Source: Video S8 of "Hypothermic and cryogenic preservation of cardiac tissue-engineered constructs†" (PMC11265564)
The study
The authors build heart tissue constructs from 90% human iPSC-derived cardiomyocytes and 10% human fetal cardiac fibroblasts in a gelatin-collagen hydrogel, supported by a printed hexagonal polycaprolactone fibre scaffold (designed side length 400 µm). They compare constructs stored cold (4 °C) or frozen for three days with unstored controls.

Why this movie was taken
It belongs to a series testing whether cardiomyocyte age when the construct is made matters. Here the cells were at differentiation day 14. If Video S8, this is the unstored control at D7 + 3, meaning seven days of culture plus three more. Single bright-field view, no fluorescent marker, filmed with a GoPro on a microscope over a warm plate at 37 °C. The methods state videos of twenty seconds. No clock or scale bar is visible.

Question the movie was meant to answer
Does the construct move, and if so, where, how regularly, and how well coordinated across the field?

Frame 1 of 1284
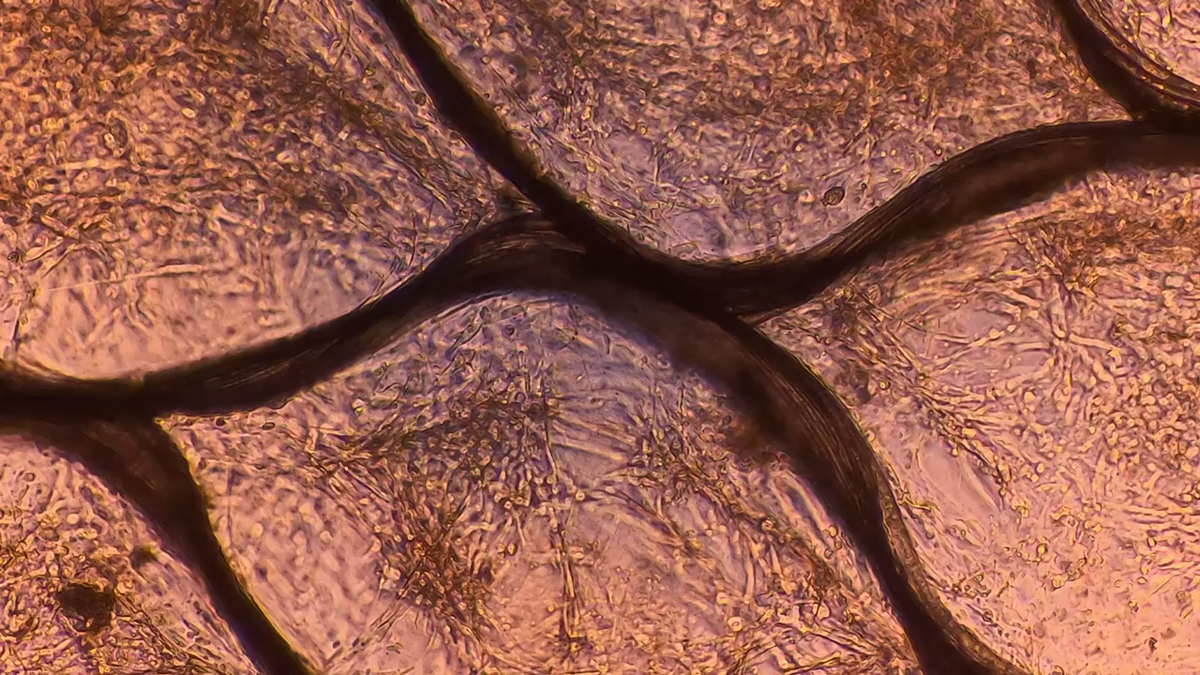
The construct is a living heart tissue in which human iPSC-derived cardiomyocytes, the intended force generators, share a gelatin-collagen gel with a minority of fetal cardiac fibroblasts. In such cardiomyocytes generally, an action potential opens L-type calcium channels, calcium released from the sarcoplasmic reticulum drives actin-myosin sliding, and calcium reuptake allows relaxation. Gap junctions pass excitation between cells; fibroblasts remodel the collagen and help transmit force. At differentiation day 14 the cardiomyocytes were young, and such cells typically pace themselves, so no stimulus should be needed. The movie asks whether enough of them are coupled to move the tissue as one, or whether islands beat alone.

Here the cells populate every visible compartment between the stacked polycaprolactone walls, which block the light and look dark. Elongated cells or processes form interwoven strands, some reaching the walls, and are packed into dense clusters in places, while other areas are sparser or hold rounder cells. That network offers plausible routes for force and current, although bright-field cannot separate cardiomyocytes from fibroblasts or show gap junctions. The walls curve rather than run straight, perhaps from tissue tension, perhaps from fabrication or handling. A single frame cannot tell contraction from rest, so beating remains untested.

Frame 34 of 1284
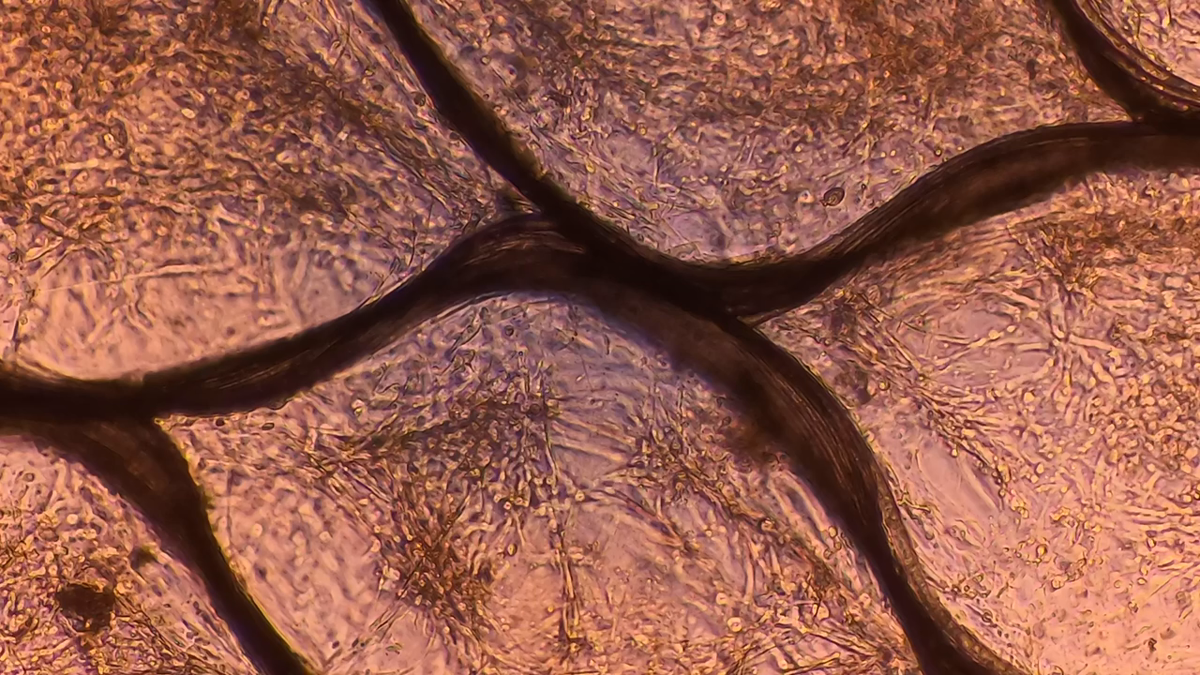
The tissue shows no resolvable contraction over this stretch. Cell clusters and strands hold their spacing on both sides of the lower scaffold wall, and the strands anchored near the wall junction neither shorten nor pull it into a new curve. Any residual displacement is too slight to separate from whole-field drift or frame-to-frame flicker.

This says little yet about whether the cardiomyocytes can beat. If the clip lasts about twenty seconds, only about half a second has passed, and spontaneous beats in young iPSC-derived cardiomyocytes are often a second or more apart. The cells could therefore be in diastole, with cytosolic calcium low and few cross-bridges cycling while their pacemaker currents depolarise the membrane toward threshold. Equally, they could be quiescent, contracting too weakly to deform the gel and the stiff polycaprolactone, or moving out of the focal plane. Without a calcium or voltage signal, these remain open; a repeated inward pull and recoil would favour beating.

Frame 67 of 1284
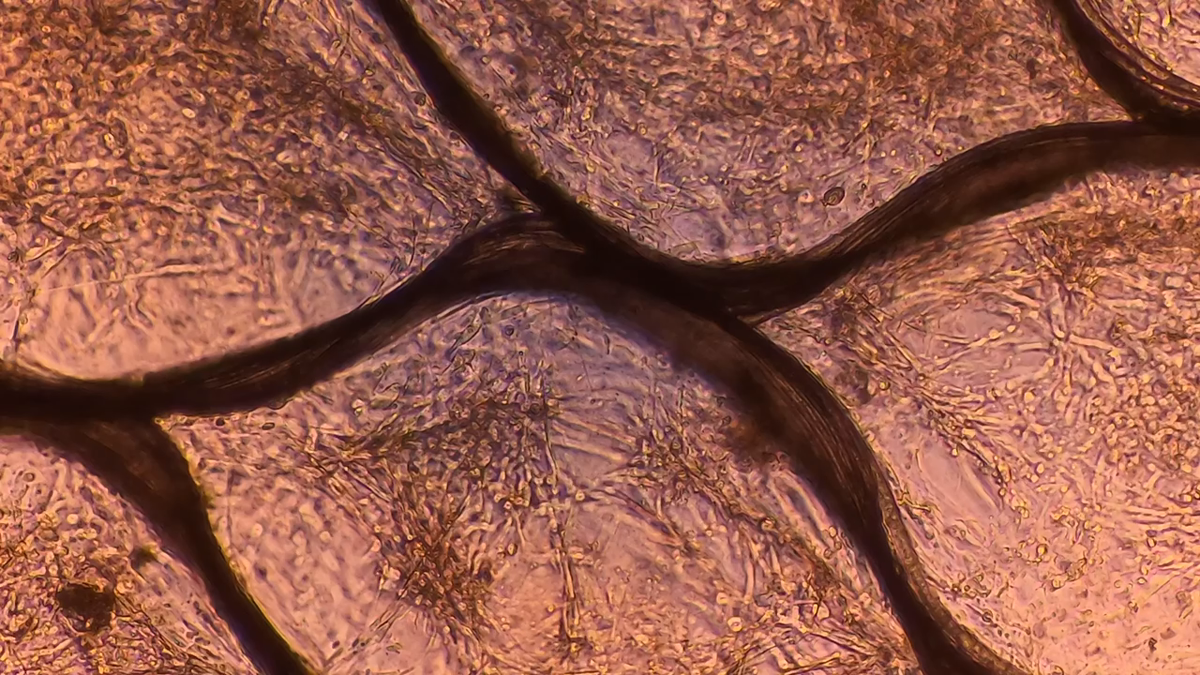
The tissue again shows no visible twitch. Cells and strands beside the lower-left wall junction keep their spacing from the scaffold and from one another, and neither the dense cluster in the central compartment nor the strands fanning from it pull inward and recoil.

If the clip lasts about twenty seconds, the quiet period now totals roughly one second. A twitch in young iPSC-derived cardiomyocytes commonly takes a few tenths of a second, because calcium release and especially its reuptake are slow, so a strong beat here should have been caught partway through. This makes vigorous, tissue-wide beating faster than about one per second less likely, but a slower rhythm still fits, with the cells in a long diastole between pacemaker firings. Quiescence, or twitches too weak to deform the gel, remain equally possible. The held strand layout shows only that the network's shape is stable, not that its cells are electrically coupled.

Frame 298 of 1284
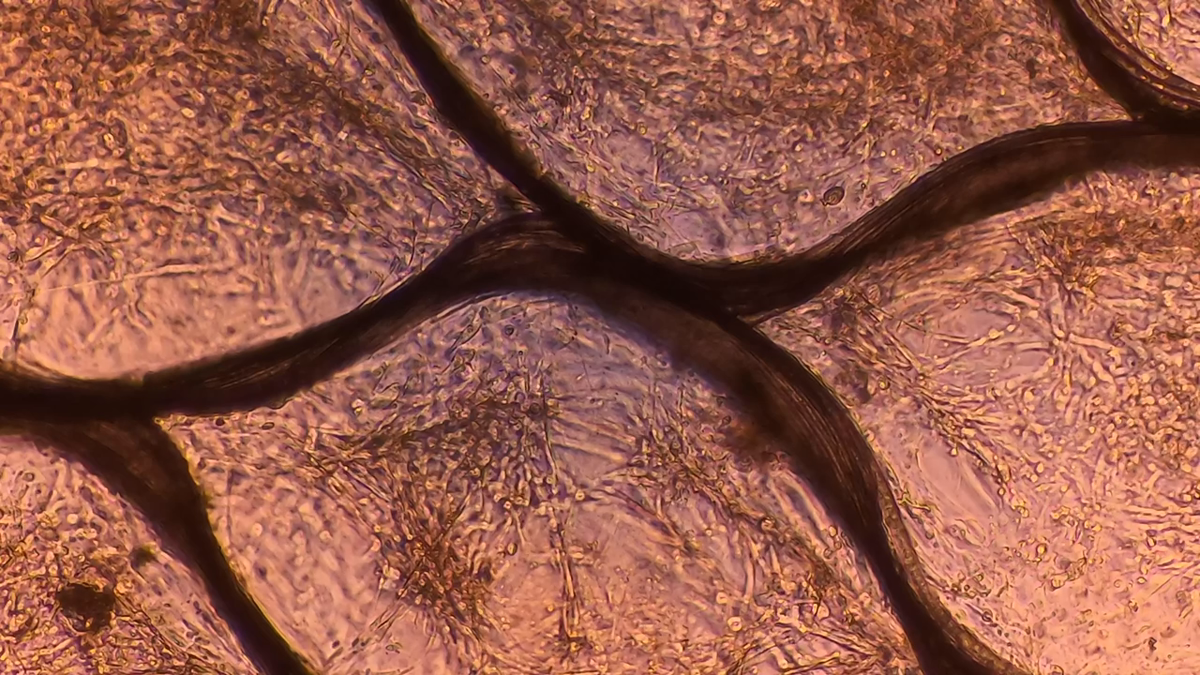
The tissue shows no contraction of its own, although the whole field is not perfectly still. In the right-hand compartment, elongated cells radiate from a common node, so shortening should draw their tips inward. They keep their reach and spacing, and the dense band beside the curved wall neither pulls away from it nor recoils. Near frame 100, cells and scaffold jump together by a few tenths of a micrometre, probably a knock to the setup. Around that jump the field also sways as one piece, by roughly 0.2 µm about once a second if the clip lasts about twenty seconds.

Cells and walls share the sway, so it is not local shortening. Beating elsewhere in the construct could tug this region bodily, at a rate plausible for young iPSC-derived cardiomyocytes, but vibration of the dish, stage or camera would look the same. No strong twitch occurs anywhere in this interval, so the tissue in view has now been locally quiet for about 4.6 seconds. Slow pacing, weak twitches or electrically silent cardiomyocytes remain possible. The network also shows no net shape change, arguing against a developing sustained contracture; fibroblast-driven gel compaction typically takes hours and would not show here.

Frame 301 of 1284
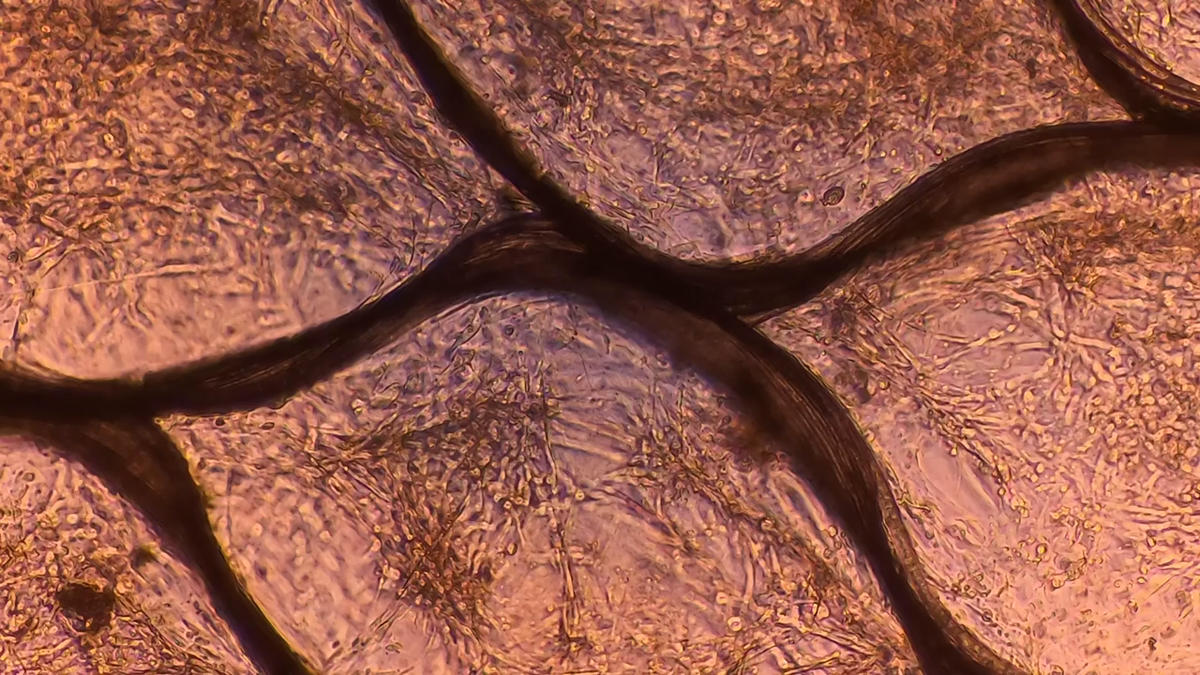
The tissue makes no resolvable contraction in this interval. In the right-hand compartment, the elongated cells radiating from their common node keep their reach, and the dense diagonal band holds its distance from the curved wall. The slight differences in fine cell texture are no larger than flicker and show no shared inward direction.

If the clip lasts about twenty seconds, these three frames span only about 0.05 seconds. In young iPSC-derived cardiomyocytes, calcium release and cross-bridge recruitment usually take longer than this to build a full twitch, so the stillness rules out only a fast, strong shortening phase at this moment. The cells could be in diastole, electrically silent, or at the very start of a twitch still too small to see. The interval is too short to shift the balance between slow pacing, weak force and quiescence. A coordinated pull toward the node or dense band over the next few tenths of a second would favour a beat.

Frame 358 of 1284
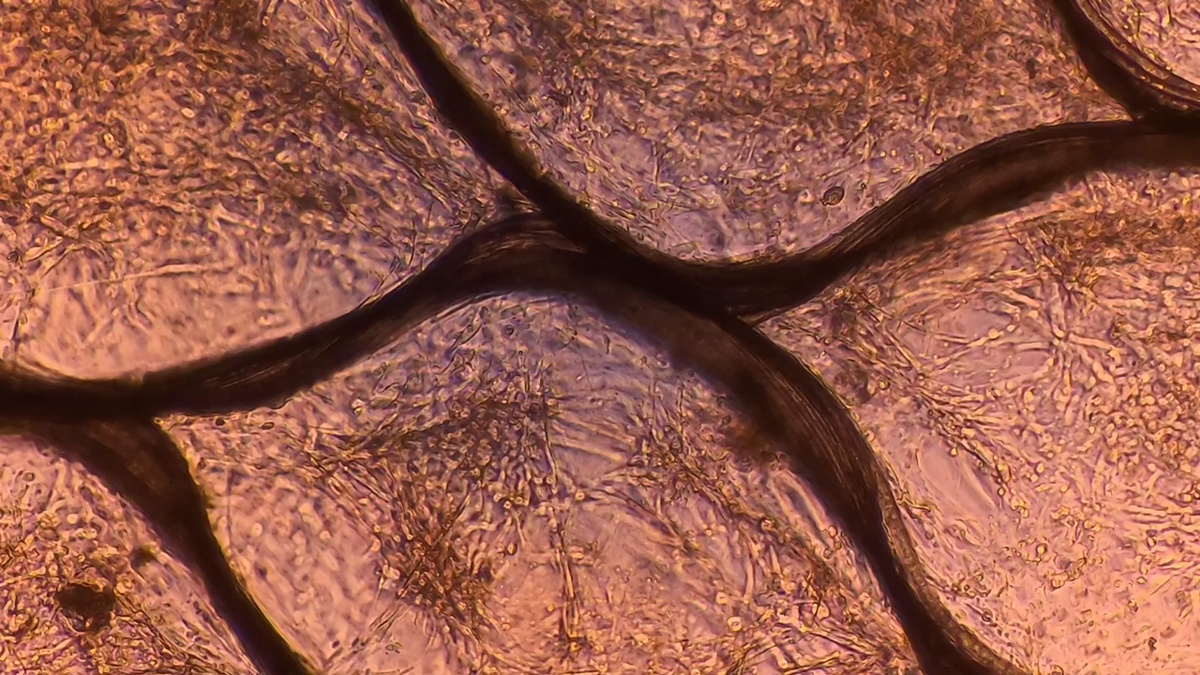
The tissue does not contract, so the earlier suggestion that frame 301 might have caught the very start of a twitch now looks unlikely. In the right-hand compartment, the elongated cells meeting at the node neither draw inward nor recoil, and the diagonal strand bundle keeps its distance from the scaffold wall. The field as a whole shifts by about 0.2 µm and largely returns, but walls and cells travel together, as in the earlier sway.

If the clip lasts about twenty seconds, this stretch covers roughly 0.9 seconds. Twitches in young iPSC-derived cardiomyocytes usually last long enough to be caught here, so a strong local beat is improbable. Any cardiomyocytes that did fire in view probably produced too little force to deform the gel; otherwise they were resting between slow pacemaker discharges or electrically silent. Bright-field cannot decide among these, and the lack of local movement leaves coupling between compartments untested.

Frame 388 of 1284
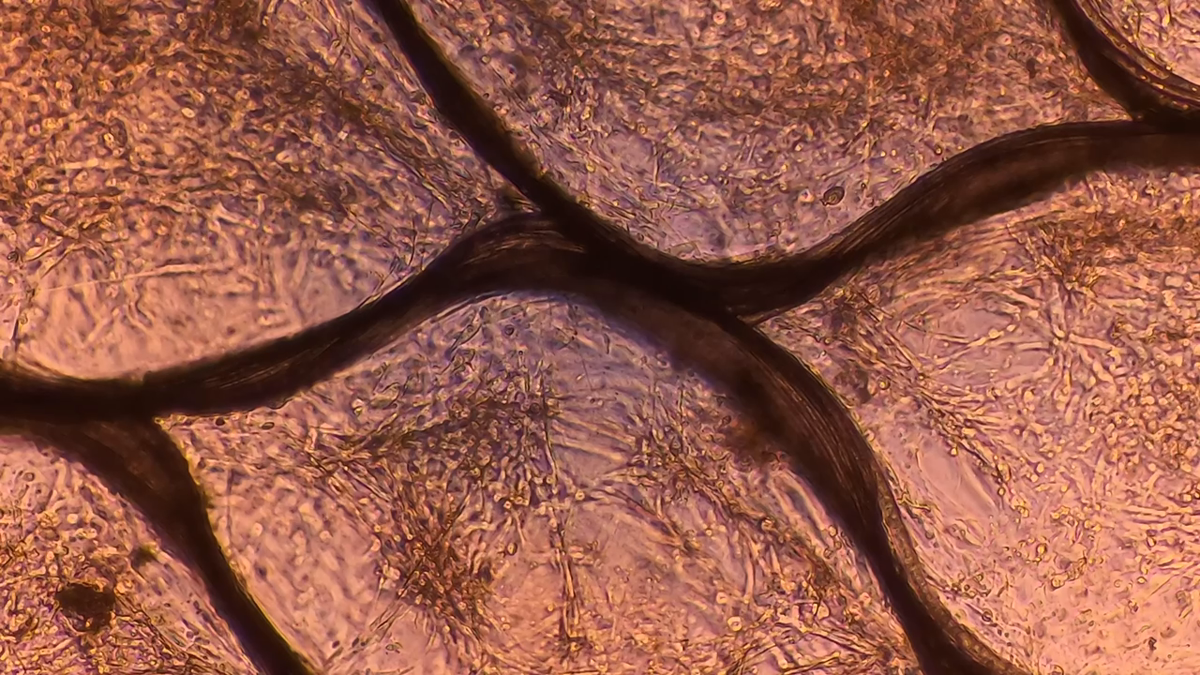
The tissue remains free of local contraction, with no visible twitch in any compartment. In the right-hand compartment, the cells radiating from the node keep their reach. The strand bundle beside the scaffold holds its spacing, and the thin strands crossing the sparse gel next to it, where little material should resist a pull, neither tighten nor slacken.

If the clip lasts about twenty seconds, this adds roughly half a second and extends the run without a local twitch to about 6 seconds from the first frame. A regular, strong local rhythm faster than about 10 beats per minute is therefore unlikely. Spontaneous rates in young iPSC-derived cardiomyocytes are often higher, so quiescence or twitches too weak to deform the gel now seem more probable than a long diastole, though slow or intermittent firing still fits. Stillness does not show that the cells are dead or uncoupled, since excitation without visible shortening would look the same.

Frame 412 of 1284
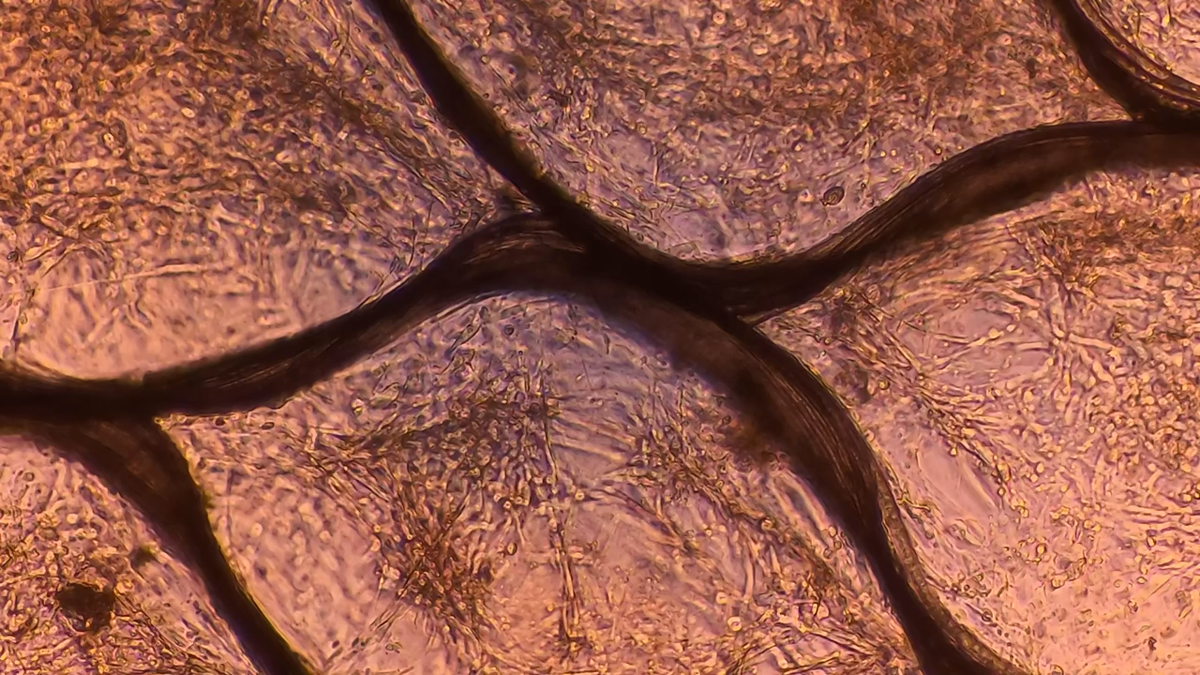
The tissue still shows no resolvable twitch. In the right-hand compartment, the cells meeting at the node and the thin strands crossing the sparse gel beside it keep their length and spacing, and the scaffold wall next to them is not pulled inward.

If the clip lasts about twenty seconds, this adds roughly 0.4 seconds and brings the run without a local twitch to about 6.4 seconds. That modestly strengthens the case against regular, strong local beating, leaving electrical silence, weak force, or slow or intermittent firing. Weak shortening need not mean weak cells: cardiomyocytes anchored to gel and scaffold, and pulling against one another in this criss-crossed network, could build tension almost isometrically. However, the slender strands over sparse gel do not change relative to their surroundings and give no sign of such tension, and bright-field cannot measure it.

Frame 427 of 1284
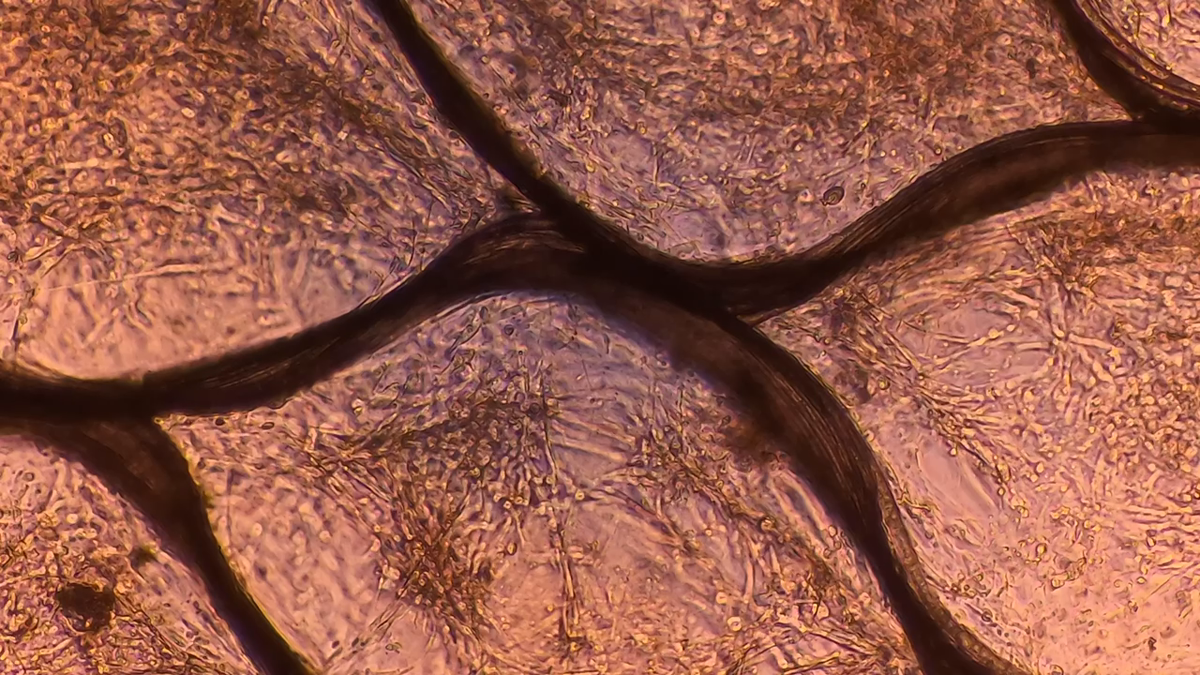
The tissue in view makes no contraction. In the right-hand compartment, the cells meeting at the node hold their reach, and the free-looking ends of the diagonal strand bundle, which border sparse gel and should be among the easiest parts to displace, neither draw back nor return.

If the clip lasts about twenty seconds, this interval covers only about 0.23 seconds. That is long enough to catch the rising phase of a strong twitch, but too short to change the balance between slow or intermittent firing, weak force and electrical silence. The run without a local twitch now reaches roughly 6.7 seconds. The absence of even a local pull also gives no support here to the idea of islands beating alone, although small or out-of-focus twitches could be missed.

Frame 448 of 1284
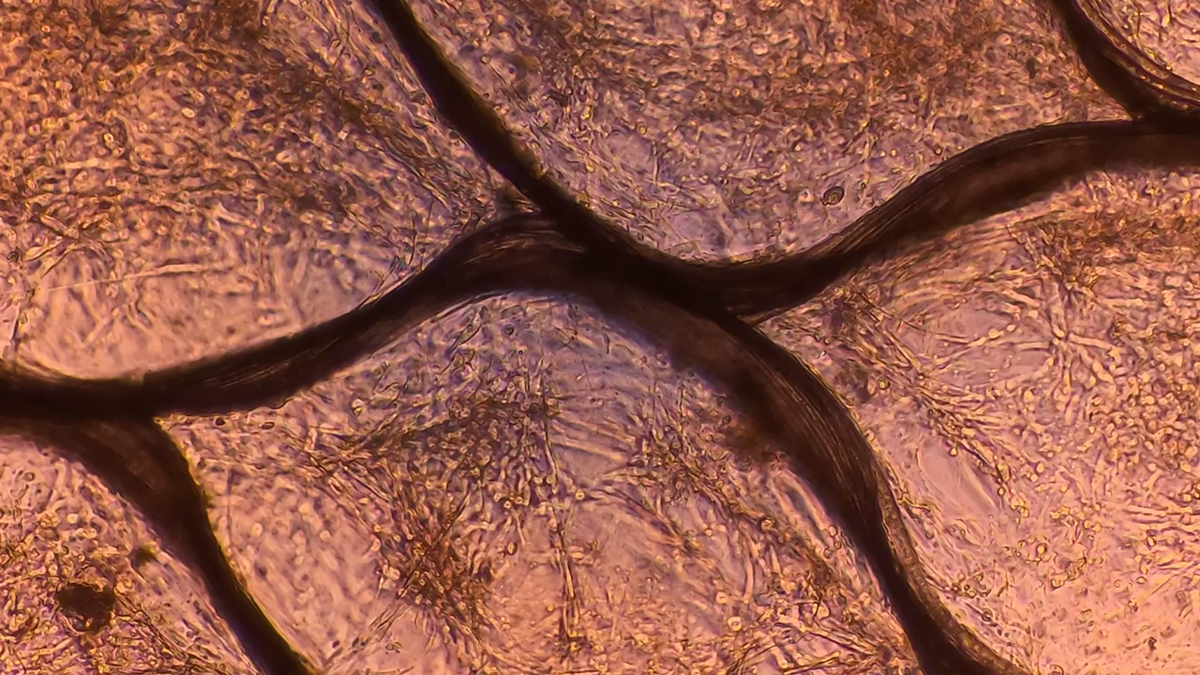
The tissue makes no contraction, now also in the compartments around the left-hand wall junction. There, the long, slender process crossing sparse gel neither straightens nor shifts relative to its surroundings, and the cells lining the junction keep their distance from the scaffold. The node and strands in the right-hand compartment are equally still, so no compartment shows a pull that its neighbours lack. The field only slides by about 0.2 µm as one piece, another swing of the shared sway.

If the clip lasts about twenty seconds, this adds roughly 0.33 seconds and takes the run without a local twitch to about 7 seconds. Regular, strong local beating above about 9 per minute is unlikely. Slow or intermittent pacing, twitches too weak to deform the gel, and electrical silence all remain open. The slender process probably belongs to a spread cell, perhaps a fibroblast, so its stillness says more about the lack of transmitted pull than about cardiomyocyte excitability.

